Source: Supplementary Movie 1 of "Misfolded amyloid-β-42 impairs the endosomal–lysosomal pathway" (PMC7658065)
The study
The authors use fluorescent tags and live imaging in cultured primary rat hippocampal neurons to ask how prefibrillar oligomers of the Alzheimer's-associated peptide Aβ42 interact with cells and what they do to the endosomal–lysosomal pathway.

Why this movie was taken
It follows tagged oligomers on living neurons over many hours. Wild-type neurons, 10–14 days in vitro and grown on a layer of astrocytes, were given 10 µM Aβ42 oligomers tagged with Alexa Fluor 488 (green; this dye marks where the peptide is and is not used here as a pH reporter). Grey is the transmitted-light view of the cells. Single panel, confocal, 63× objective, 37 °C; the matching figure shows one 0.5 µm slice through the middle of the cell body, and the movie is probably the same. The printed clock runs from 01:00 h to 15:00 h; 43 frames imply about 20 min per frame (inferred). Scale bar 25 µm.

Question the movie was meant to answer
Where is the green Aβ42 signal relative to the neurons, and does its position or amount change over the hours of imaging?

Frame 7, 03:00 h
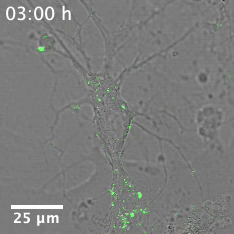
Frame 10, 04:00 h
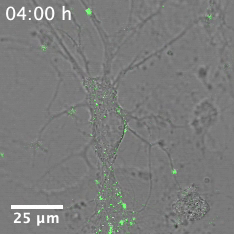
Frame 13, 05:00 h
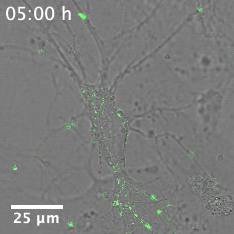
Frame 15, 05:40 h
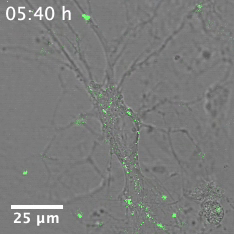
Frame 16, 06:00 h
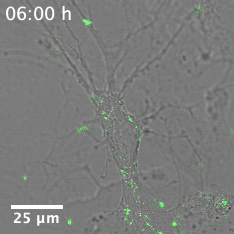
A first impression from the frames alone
The dendritic pole of the soma becomes sparse in Aβ42 while the juxtanuclear cluster forms and lasts. Seen: from 01:00 to about 05:00 h most upper-soma puncta lie at the bases of the dendrites. From about 06:40 h signal concentrates several micrometres deeper, in the angled limbs just above the presumed nucleus. From about 09:00 h to the end the dendritic pole carries few puncta, although its granular texture is still visible, so it has not simply left the slice. The notes describe the chain's persistence but not this emptying. Established: degradative endolysosomes concentrate near the nucleus and endosomes mature on the way there. Inference: one early peptide pool may have moved inward and consolidated into a long-lived, poorly degraded store. The somatic plateau after 07:00 h would then mean relocation and retention, not a static state.

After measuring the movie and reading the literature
Aβ42 builds beside the nucleus, without proven relocation
In one neuron followed for 15 hours, the Alzheimer's peptide thinned to about half of its early peak where the dendrites leave the cell body, while the zone beside the nucleus brightened about fourfold; inward movement from one place to the other could not be shown.

The tests that would decide this claim cannot be run here: no z-stack, lysosome marker, surface quench or fast tracking. The one movement test that could be run came out against relocation. All main-movie numbers come from one soma.

Neurons carry endocytosed cargo toward lysosomes concentrated in the soma (established). The first reader saw the dendritic end of this soma lose Aβ42 as a cluster formed above the nucleus, and proposed that an early pool moved inward and was stored.

The contrast is seen but overstated. With the dendrite bases as a moving reference, green in the first 8 µm peaks at 02:00-03:40 h and later averages 45% of that; the next 8 µm rises about fourfold. No late frame of 19 reaches the early range, yet 15 of 19 lie above the lowest frame of 04:00-05:40 h, so the later decline is modest. The pole keeps two patches, dimmer and fuzzier, to the end. It holds the majority of signal only to about 03:40 h.

Relocation is not supported. Summed frame-to-frame shifts suggested 2.4 µm of inward drift, and I first accepted this. Direct comparisons gave no shift in the pole and mostly small shifts below it, with green and grey often moving together, although the method recovers an injected 4 px shift. Correlations over long gaps are low, so some movement is not excluded. Pole loss could supply about a fifth of the juxtanuclear gain. A spot at the depth of the cluster's lower corner is present from 02:00 h. Total soma signal in the measured zones rises 2.7-fold. I infer continued addition to an endolysosomal store placed early, with pole thinning from turnover and slice change.

Slice change is the strongest rival. Pole signal changes by a third or more in six single intervals, and the juxtanuclear zone nearly doubles in one. Stable transmitted-light texture and adaptive focus argue against gross defocus, but cannot fix a 0.5 µm slice.

Movie 2 shows acidified Aβ42 appearing in somata beside nuclei within two hours, without pole thinning; its dye is pH-dependent and its run short, so it is a weak test.

The source paper reports perinuclear lysosomal accumulation and retention, and prints this cell in Fig. 2a. Other opened papers report lysosomal Aβ42 stores. What remains is thinning at one dendritic pole, with a plausible focus confound: a small new case of a known kind. Z-stacks with LAMP1 and surface quenching across many neurons would decide it.

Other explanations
1. Mainly relocation of the pole pool (first reader): 0.08. For: opposite trends; a line of puncta at depth 14-28 px in frame 13 precedes the limb at 18-28 px in frame 18; summed frame-to-frame green shift is +5 px while grey is -1 to 0. Against, run on review: the pole-only window gives a summed shift of +1 and a direct frame 9-18 shift of 0; the upper window compared directly gives only +1 (9-18), +2 against grey +1 (13-18), and 0 (12-19); in the juxtanuclear window green and grey move together (+2/+2 for 13-18, +4/+5 for 12-19). The test recovers an injected 4 px shift, but direct correlations over long gaps are low (grey 0.23-0.52 ). Also against: stable patches and the intensity balance.
2. Slice or shape change as the main cause: 0.25. For: single-step swings in pole signal, fuzzy residual patches, jump at frames 16-17, tilting soma. Against: adaptive focus overnight, stable pole texture, several hours' persistence; zone step changes are not consistently coupled (P-J correlation -0.07, J-N 0.40).
3. Bleaching or display scaling as the cause of thinning: 0.02. Other green rises.
4. Surface peptide at the pole shed or internalised: 0.05; untestable without quenching.

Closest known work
Nearest: PMC7658065 (source, opened), same cell and same lysosomal accumulation; what is left is only the thinning at the dendritic pole in one soma.
PMC2912373 (opened, passages): FAM-Aβ42 in N2a cells, LysoTracker colocalisation increasing to 48-72 h under continuous exposure; differs in fixed time points and cell line, and signal falls after a pulse.
PMC8123703 (opened, passages): labelled Aβ42 in lysosome-marker vesicles in hippocampal neuron somata at 24 h; no time course of position in the passages read.
PMC10035078 (opened, passages): lysosome density falls with distance from the soma, and dendritic cargo needs RAB7-dependent transport to it; no Aβ.
PMC9118757 (opened, abstract only returned): Aβ oligomers raise lysosome number and size and lower the moving fraction; measured in neuronal branches.
PMC8938454, PMC5569475 (abstracts in search only, not opened): lysosome positioning; Aβ and enlarged multivesicular bodies.

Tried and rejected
Inward drift from summed frame-to-frame shifts (+5 px): I first read this as real movement of 2.4 µm. Direct comparisons gave 0 to +3 px (and isolated negative values, -5 to -1), with green and grey often moving together, so I dropped it. Notch landmark for registration: it slid along the right margin. Background boxes for noise or bleaching: green is zero in several frames and floating clumps enter late. Following the limb as one spot: the follower jumped to the lower corner. Individual endosome tracking not attempted at 20 min intervals. Movie 2 zone sums: noisy, pH-dependent dye. Threshold-trend p values not used: one cell, autocorrelated frames.

